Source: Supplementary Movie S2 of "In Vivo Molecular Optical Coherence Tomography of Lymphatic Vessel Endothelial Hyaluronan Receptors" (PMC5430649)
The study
The authors use optical coherence tomography (OCT) in the ears of living, anaesthetised BALB/c mice. They inject a biotinylated antibody under the skin and, 30 min later, streptavidin-coated polystyrene microbeads about 1 µm wide, aiming to label LYVE-1, a receptor on the cells lining lymphatic vessels.

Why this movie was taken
It is the non-targeted control. This ear received a biotinylated isotype control antibody instead of anti-LYVE-1, then the beads. A single greyscale panel shows an OCT cross-section of the ear with a capillary lymphatic vessel. Brightness reports backscattered light: tissue scatters strongly, lymph is nearly transparent so lymphatic vessels look dark, and the beads scatter strongly. No fluorescent marker is used. Printed labels read "Control" and the stage, from "Pre-MB" (presumably before microbeads) to "Post-120min"; the study's imaging times after bead injection were 5, 15, 30, 60, 90 and 120 min. No scale bar is visible; the frame interval is not stated.

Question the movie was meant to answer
Without a LYVE-1 antibody, are beads seen in the lymphatic vessel, where, and how does this change over time?

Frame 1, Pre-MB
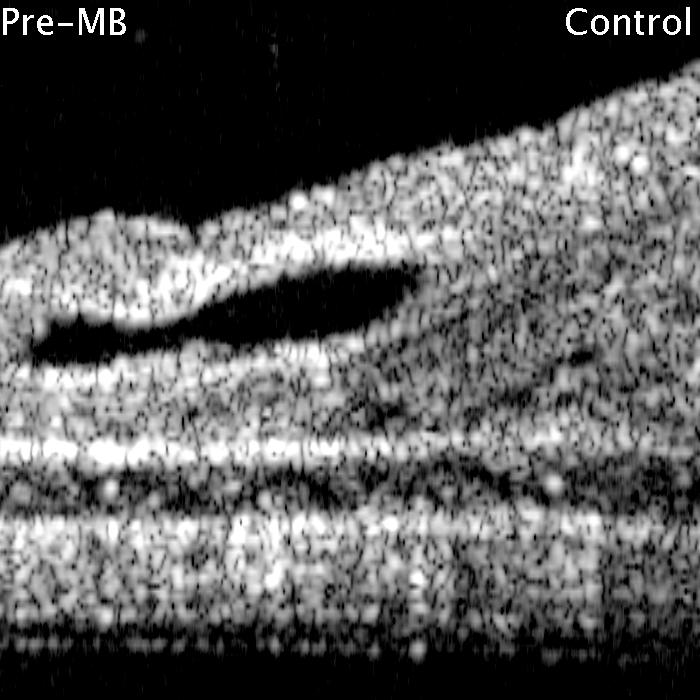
The mouse ear is two sheets of skin around a thin plate of cartilage, probably the darker band with bright borders below mid-depth. In the dermis above it, a lymphatic capillary holds an open, fluid-filled lumen. Its lymph scatters almost no light, whereas blood would, because red cells scatter strongly.

In capillaries like this, known from other work, a single layer of endothelial cells overlaps in loose, flap-like junctions. Anchoring filaments tie the cells to the matrix, so rising tissue fluid pulls the flaps open and lets in fluid, macromolecules and particles. These cells carry LYVE-1, a hyaluronan receptor, but the isotype antibody should not recognise it. The experiment therefore asks what streptavidin beads do without that specific tether: whether they enter, drift with lymph, settle or stick nonspecifically.

At this stage the lumen is empty of detectable scatterers, with no bright particles in the fluid or protruding from the wall. The vessel is wide along one stretch and narrows beneath a fold in the overlying skin, consistent with a thin, compliant wall that takes the shape of its surroundings. The endothelium itself is too thin to distinguish from bright dermis. Bright spots already dot the tissue, so only new scatterers inside the lumen will be convincing evidence of beads.

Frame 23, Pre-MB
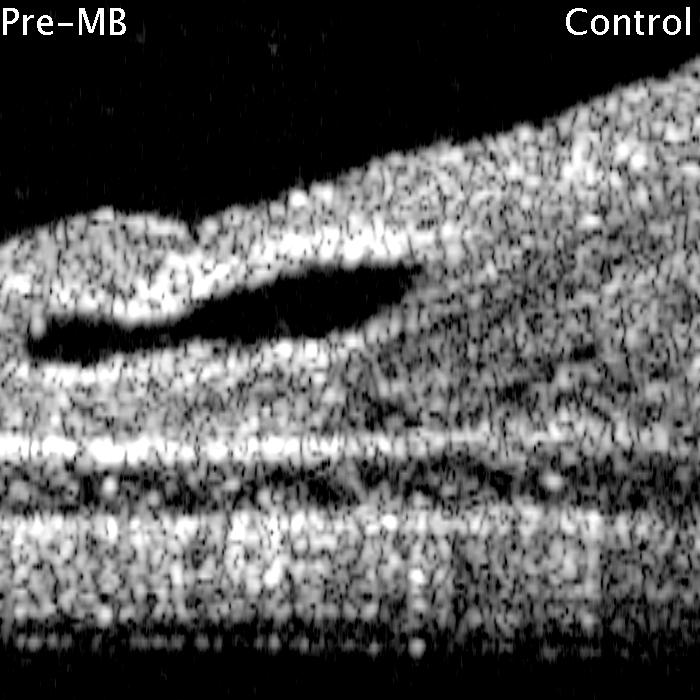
The lymphatic capillary holds steady: its lumen stays open and dark along the same stretch, and the depth of its narrowest part varies by no more than about a tenth, with no sign of contraction, collapse or refilling. That fits an initial lymphatic, which lacks the muscle coat that lets collecting vessels pump (PMC7274196) and whose calibre depends instead on the balance of fluid pressures and on its tethers to the matrix. Lymph could still be moving, because clear fluid carries nothing to reveal its flow.

The lymph is not quite empty, however. One faint speck sits near the neck, brightens in almost the same place, then fades away before the interval ends. Its fixed position over many frames makes noise unlikely; a stray cell, debris or a fold of wall grazing the section fits better. It should not be a bead, since beads have presumably not yet been given. The floor also brightens at one spot, probably from speckle or slight tissue movement. Isolated specks and bright wall points therefore occur without beads, and will be weak evidence of bead attachment later.

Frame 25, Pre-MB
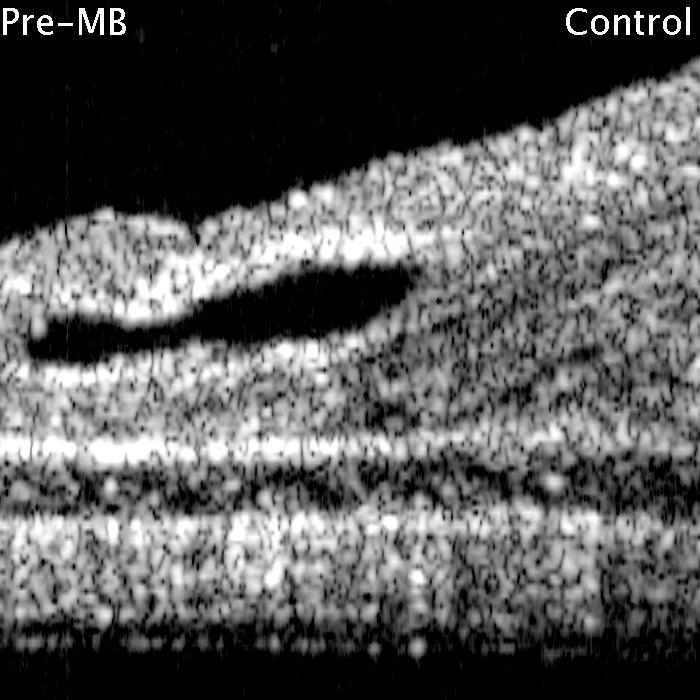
The lymphatic capillary stays at rest, its lumen open and free of distinct scatterers, with the same wide stretch and the same narrowing beneath the skin fold. A small grey point at the lumen's floor has faded, as expected of speckle or slight movement through the imaging plane rather than a particle held on the endothelium.

The tissue is less static beside and deep to the vessel's tapered end, where the fine grain of the dermis rearranges while a bright spot in the presumed cartilage and the landmarks around the lymphatic hold their places. Whole-ear movement alone would probably disturb all of these similarly. One possibility is blood flow, since in other OCT work moving red cells scramble speckle in and beneath blood vessels; a small local tissue shift could look the same. Either way, the lymphatic's shape provides a steady baseline for judging bead entry.

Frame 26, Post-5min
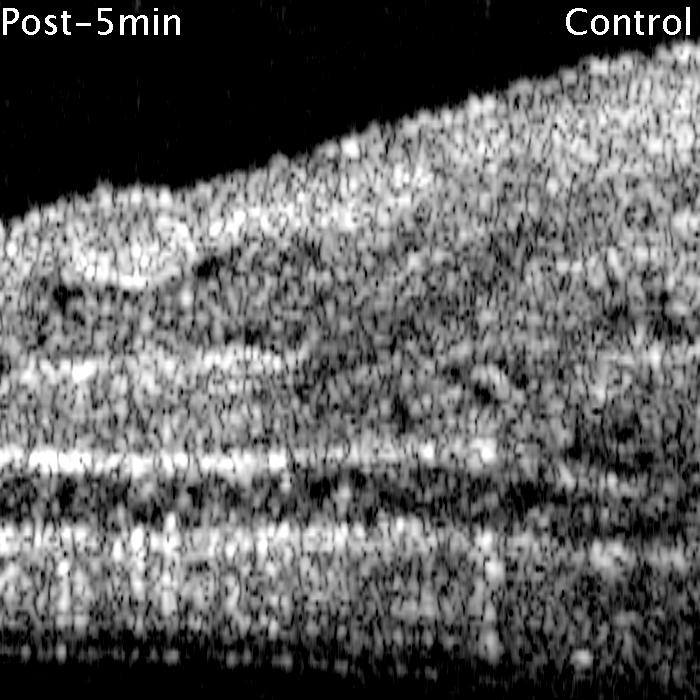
The lymphatic capillary has taken up the bead suspension: five minutes after injection, grey speckle replaces the clear lymph through nearly the whole lumen. The fill is dimmer than the bright dermis at its roof and floor, so the vessel remains traceable. Filling without a LYVE-1 antibody suggests that bead entry needs no specific tether. Fluid pressure from the injection probably drove beads through opened endothelial flaps, or through vessels torn by the needle.

The capillary also looks distended, most clearly where the skin fold had narrowed it, and the tissue between skin surface and cartilage is thicker. Injected fluid could explain both, although a slightly different imaging plane may contribute. Small dark pockets remain against the roof beside the fold and toward the vessel's narrow end, probably lymph with few beads. A bright spot beside the fold could be a clump, but nothing yet distinguishes beads stuck to endothelium from beads suspended in lymph.

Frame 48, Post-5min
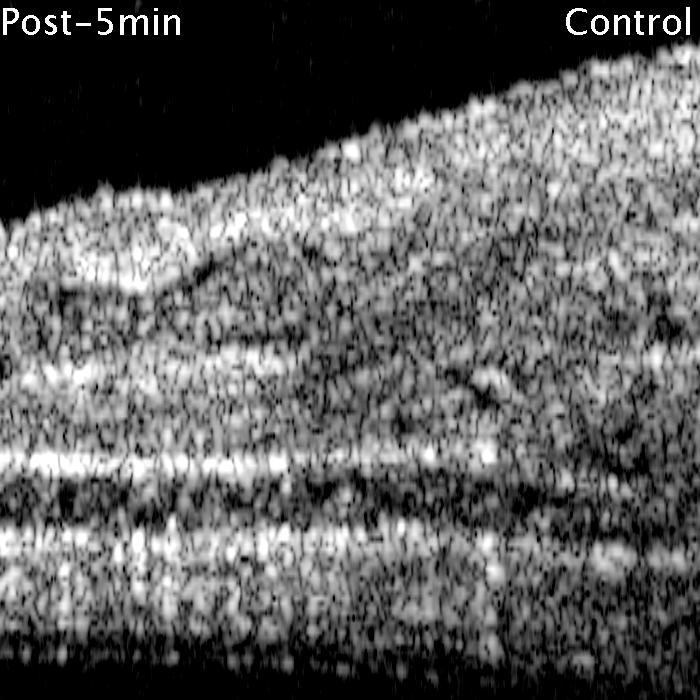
The lymphatic capillary stays filled and distended, and its beads now look more like a suspension than a coating on the endothelium. The lumen's speckle keeps rearranging while the spots in and along the cartilage largely hold their pattern, as expected if beads drift or jostle by Brownian motion. The dermis beneath the floor also changes somewhat, so slight tissue movement probably contributes and no flow direction can be read.

The bright spot beside the fold did not persist, which weakens the earlier suggestion of a clump held there. The dark pockets against the roof have joined into a thin seam along the underside of the fold, and another dark strip borders part of the floor. These are probably bead-poor lymph, the opposite of beads accumulating on the wall. Settling could help clear the roof but not the floor; local flow or a small plane shift could explain both. Beads can enter without the LYVE-1 tether, but retention remains unproven.

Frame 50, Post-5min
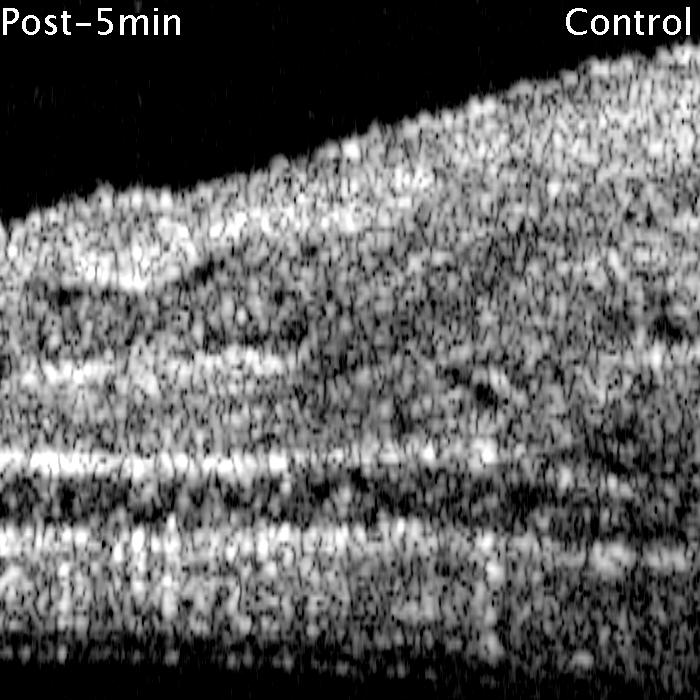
The lymphatic capillary neither empties nor refills over this interval. Its lumen stays distended and full of bead suspension, whose speckle reshuffles from frame to frame, while the bright dermis of the floor and the cartilage borders largely keep their pattern. That contrast fits mobile beads, although speckle turnover alone cannot separate Brownian jostling from slow flow.

The bead-poor margins persist but become patchier: the seam beneath the skin fold breaks into separate dark pockets, and another remains above the floor near the vessel's narrower end. Their return in roughly the same places makes a passing plane shift a less likely explanation; incompletely mixed lymph is one possibility. Settling should contribute little so soon, since a single 1 µm polystyrene bead sinks only about 1–2 µm per minute in water. No bright layer builds on the wall, so there is still no sign of nonspecific attachment; later clearance will test whether any beads are retained.

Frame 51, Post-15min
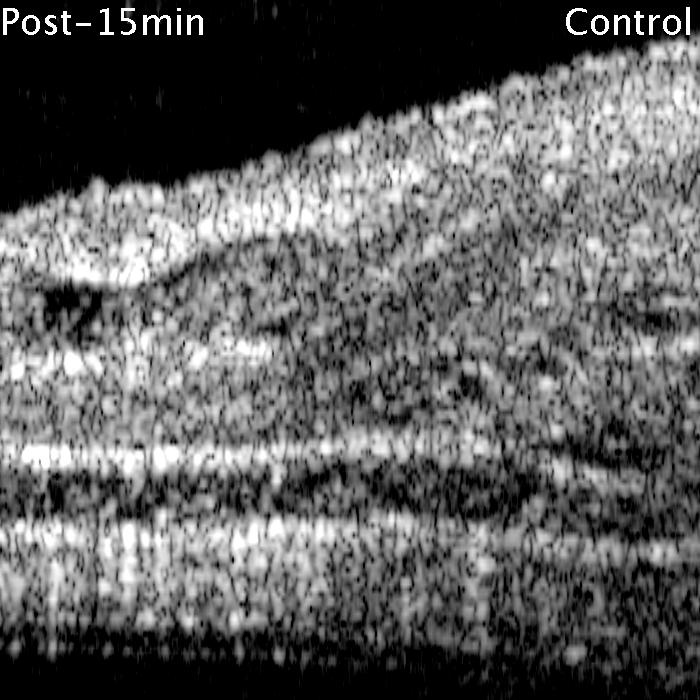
The lymphatic capillary begins to clear unevenly between 5 and 15 minutes. On one side of the skin fold, the small bead-poor pocket has deepened from the roof most of the way to the floor and darkened toward its pre-bead appearance. Most of the remaining lumen still holds grey bead suspension, and the vessel stays distended.

Inflow has probably slowed as injection pressure dissipates, letting clearer lymph replace or displace beads locally. A slightly different imaging plane could also expose a less filled part of the vessel.

The dark seam beneath the roof on the fold's other side is now smoother and more continuous. Settling could contribute only softly: single beads would sink roughly 10–20 µm in this interval, but Brownian motion would spread beads of this size over a similar distance and blur any clear layer. Nor would settling readily explain the deeper, localised pocket.

The roof beside the cleared lymph gains no obvious bead layer. The floor is patchier, with isolated bright spots, but dermal speckle or settled beads could produce these, so nonspecific attachment remains unproven.

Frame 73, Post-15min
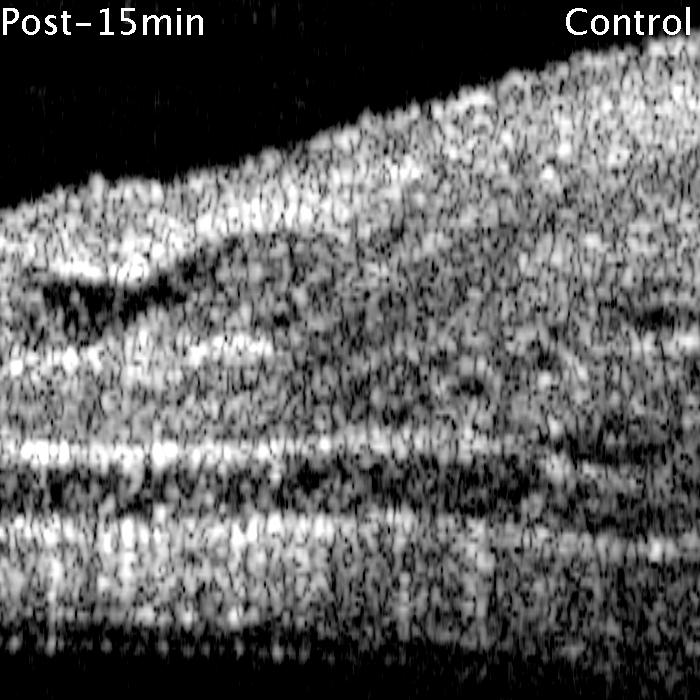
The clearer lymph appears to move along the capillary. The bead-poor pocket spreads beneath the skin fold, joins the thin seam on the far side and continues along the roof toward the wider lumen. Behind it, grey speckle creeps back into the part that had been darkest, so the pocket seems partly to shift along the vessel rather than just enlarge. This is the first movement here with a readable direction, and it fits lymph flow pushing bead suspension aside.

The spread quickens at two moments, each close to a brief jolt of the whole ear. Such jolts recur about every dozen frames and are probably breaths, which could squeeze lymph along or nudge the section. If so, this interval lasts only a few seconds. The floor's bright patches and the cartilage borders mostly keep their pattern, making drift of the imaging plane less likely as the whole cause, though not excluded.

The clear lymph hugs the roof while grey suspension remains along the floor under the fold. Beads are slightly denser than lymph, so the suspension may slump as a whole. The newly exposed roof shows no distinct bead layer, consistent with little nonspecific attachment, although bright dermis could hide a thin coating.

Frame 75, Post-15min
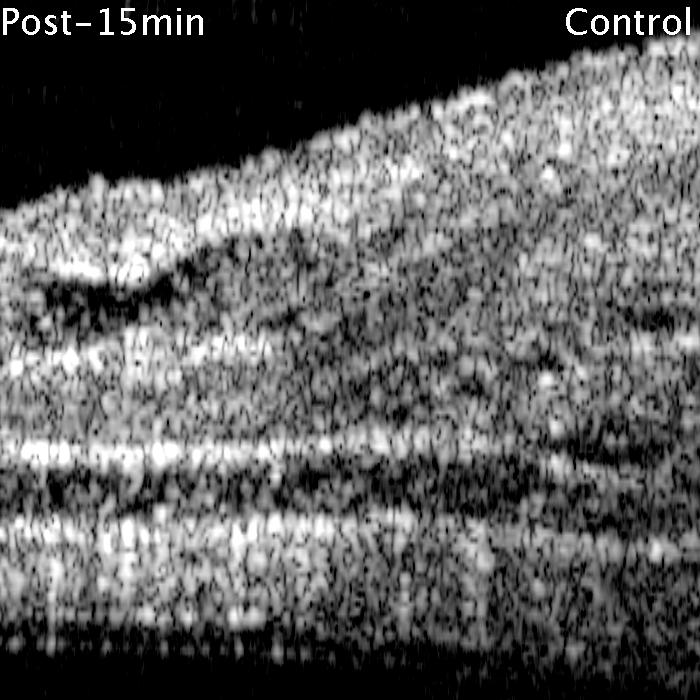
The lymphatic capillary shows no net clearing or refilling over these few frames. The clear pocket keeps about the same size beneath the skin fold, and the thin dark seam still runs along the roof on the far side. Grey speckle comes and goes in the pocket's lower part, but only as much as it has from frame to frame before. Such flicker is expected where a few mobile beads drift through clearer lymph, and it does not show a return of bead suspension.

The pause leaves the earlier directed movement without a sustained advance into the wider lumen, so a brief pulse, slow mixing or flow across the imaging plane would fit as well as steady flow. The floor's bright patches and the cartilage borders largely keep their pattern, which argues against a large shift of the imaging plane. The roof gains no distinct bead layer, so the beads still look mostly suspended, without clear nonspecific attachment to endothelium.

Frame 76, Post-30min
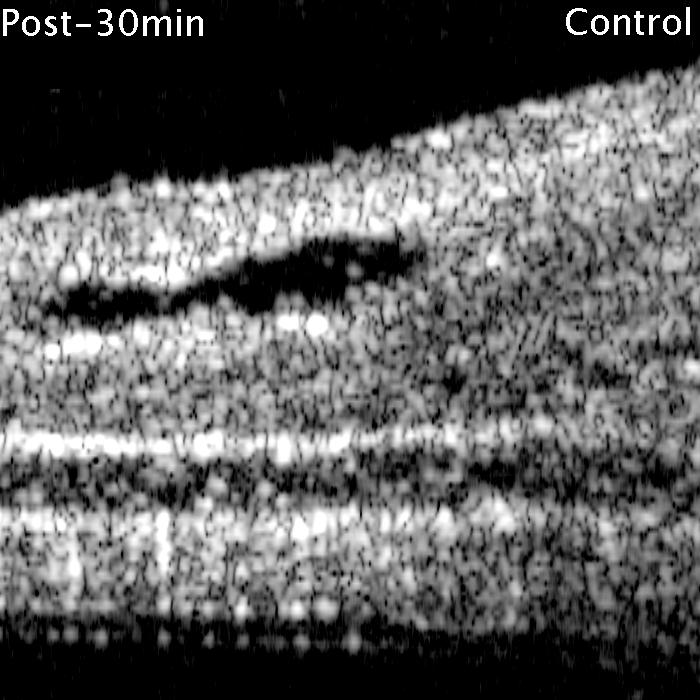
The lymphatic capillary has cleared most of its bead suspension by 30 minutes. Dark, nearly transparent lymph now fills a continuous channel from beneath the skin fold into the wider stretch, with a few separate specks left in it. This supports the earlier view that most beads were suspended rather than bound. The roof is sharply exposed without an obvious bead layer, so the endothelium shows no clear nonspecific attachment there.

Lymph drainage probably carried most beads away. Settling could add to this, since single beads tend to sink 30–60 µm in half an hour, but Brownian motion keeps beads of this size spread some 15–20 µm above a floor. Settling alone should therefore leave a diffuse grey layer rather than clear lymph. Grey material does lie between the clear lymph and bright spots along the floor; it could be settled beads, or dermis cut in a different plane, since the surrounding speckle has also changed.

The tissue above the cartilage is thinner and the wide lumen has lost about half its depth since 15 minutes, consistent with injected fluid draining and distension easing, though a plane shift could contribute to both.

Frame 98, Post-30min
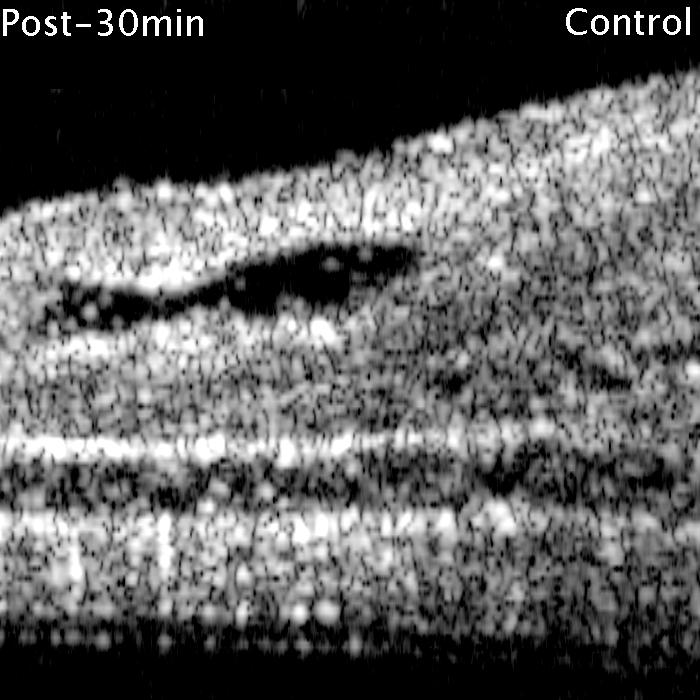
The lymphatic capillary stays mostly cleared, but several separate scatterers linger in its lymph. Two persist in the wide stretch, one holding steady beneath the roof and one slightly deeper that gradually dims, and a third brightens near the neck. Beyond the skin fold, in the narrower arm, another brightens in mid-lumen until it rivals the dermis, then dims a little. All are probably single beads or small clumps, although a lone speck could also be a cell.

None sweeps along the vessel. The arm and neck specks creep a short way together toward the narrow end while the wide-stretch specks hardly move along the vessel. That fits almost still lymph, or scatterers held just outside the section, but the interval may last only a couple of breaths. None clearly touches the wall here, so lingering is not proof of attachment.

The roof at the fold becomes rounder, and the bright floor spots spread or dim while the cartilage pattern mostly persists. This probably reflects a slight plane shift or tissue relaxation. It makes those floor spots weaker evidence for settled beads, and no continuous bead layer has formed on the endothelium.

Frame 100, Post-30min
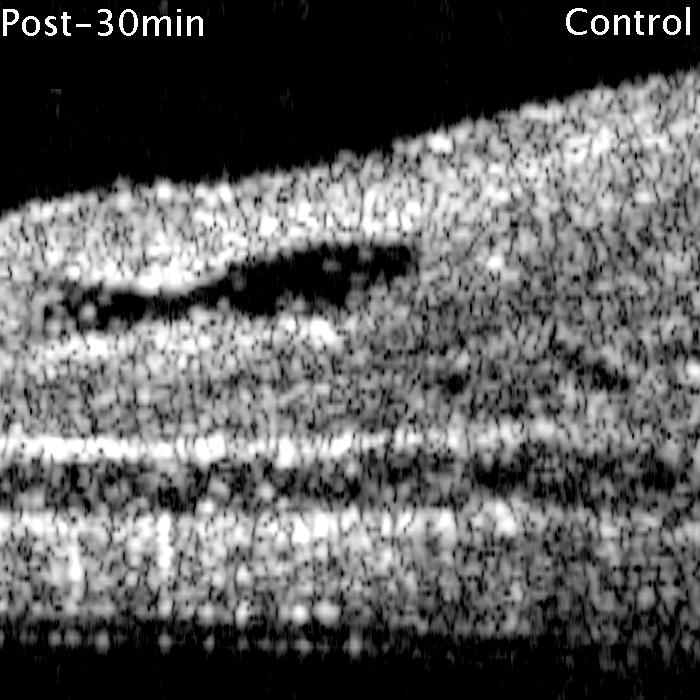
The lymphatic capillary stays mostly clear, and no new beads enter in bulk. The specks left in its lymph keep their places: two beneath the roof of the wide stretch, one near the neck and a brighter one in the narrower arm beyond the skin fold, none changing by more than its usual flicker. If they are beads, lymph is not sweeping them along visibly over these few frames, which may span only a fraction of a second; they could equally be held on wall just outside the section.

The neck beneath the fold opens very slightly deeper, following another brief jolt of the whole ear. A small shift of the imaging plane or tissue relaxation is likelier than active widening, since vessels of this kind lack a muscle coat.

No bead layer appears along the exposed roof, so there is still no clear nonspecific retention on the endothelium, though isolated beads held just outside this section cannot be excluded.

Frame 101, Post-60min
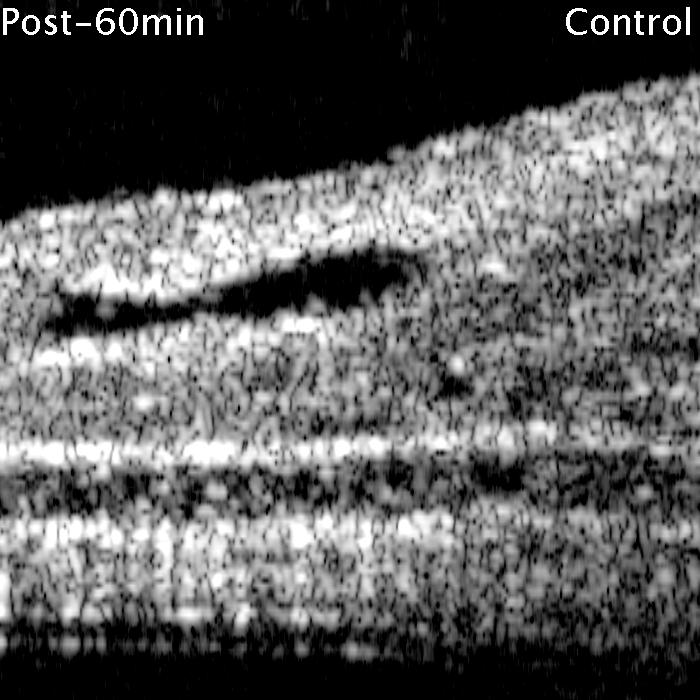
The lymphatic capillary finishes most of its clearing between 30 and 60 minutes. Clear lymph now runs from the narrower arm beneath the skin fold into the wider stretch. Several specks that dotted the lumen are gone, leaving one scatterer in the narrower arm and a grey bump on the floor of the wide stretch.

Drainage probably carried most of the lost beads away, and settling may have added some. A single bead would tend to sink another 30–60 µm in this half hour, probably comparable to the lumen's depth given that mouse ears are only a few hundred micrometres thick. Brownian motion spreads beads of this size over a similar distance, however, so a bead can still hang in mid-lumen. The remaining arm speck could be such a bead, a recent arrival, a cell or something held just out of plane.

The wide lumen is slightly shallower and the overlying ear a little thinner, consistent with continued fluid loss, though the changed speckle means the plane has shifted somewhat. The roof still shows no distinct bead layer; the bright floor spots remain ambiguous between settled beads and dermis.

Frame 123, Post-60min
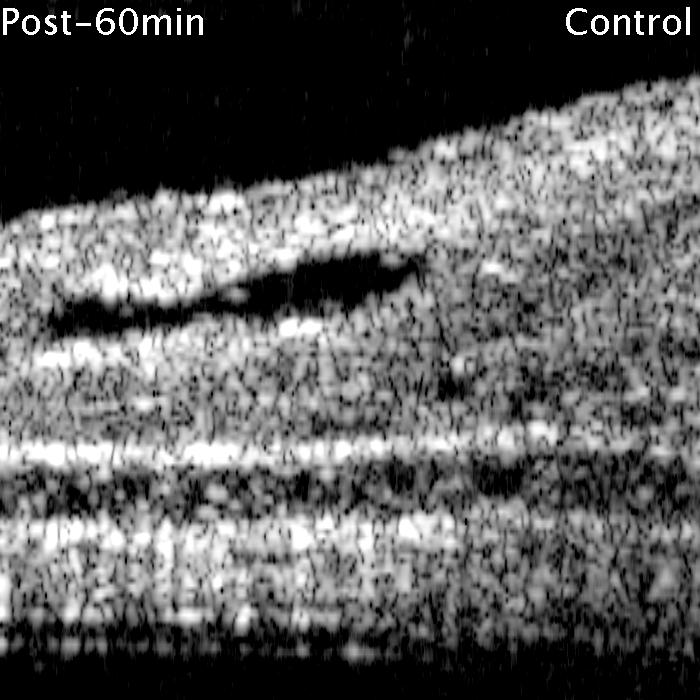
The lymphatic capillary stays almost clear, but its neck changes: grey material thickens beneath the roof until the dark channel is almost pinched off, then the channel reopens and the grey becomes a distinct speck reaching into the lymph where the skin fold gives way to the wider stretch. It could be a bead clump or cell lingering at the narrowing, or a bit of wall rising into the section.

Several scatterers creep the same short way toward the tapered end while the surrounding dermis holds its place. The arm speck moves along, dims and drops out, and a similar one lies a little farther on by the end. The floor bump in the wide stretch shifts and fades, and the grey under the roof of the tapered end strengthens. A shared direction fits slow lymph drift carrying a few beads or cells, or an oblique drift of the imaging plane; these frames cannot separate them.

The bright floor spots beneath the former bump persist, as do the cartilage borders. The bump's fading weakens the case for a settled deposit there. One roof speck is not a bead coating, so widespread nonspecific attachment remains unsupported.

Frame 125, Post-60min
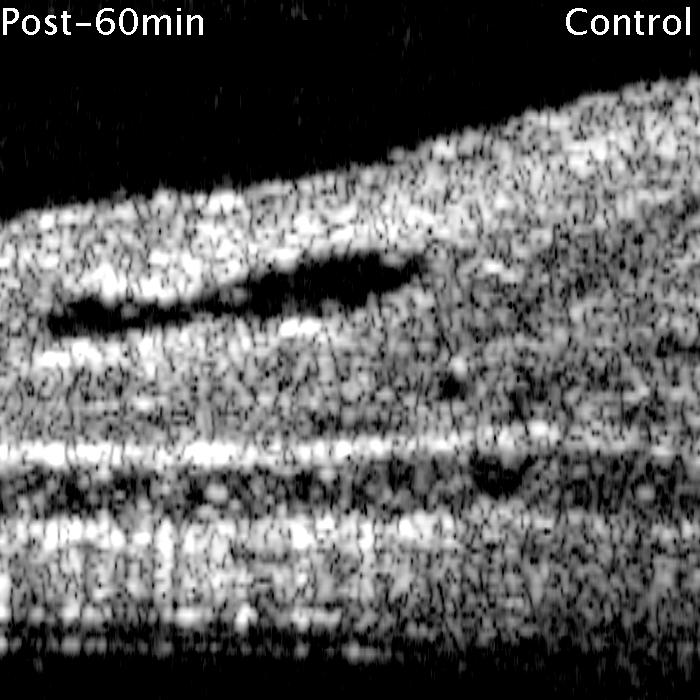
The lymphatic capillary keeps its scatterer at the neck, while the rest of its lumen stays largely clear. The speck dims somewhat beneath the skin fold but remains in nearly the same place, and the fainter one in the narrower arm also persists. A bead clump or cell lingering in slow lymph, or a bit of wall grazing the section, would both look like this. The dimming alone says little, because the skin and deeper tissue also jolt briefly at the end of the interval, probably with a breath that shifts the section slightly.

The grey material under the roof of the tapered end and the bright floor spots persist too, so they behave like tissue or like particles at rest rather than beads being swept along. The endothelium still shows no continuous bead layer, so widespread nonspecific retention remains unsupported at 60 minutes, though one or two held scatterers cannot be excluded.

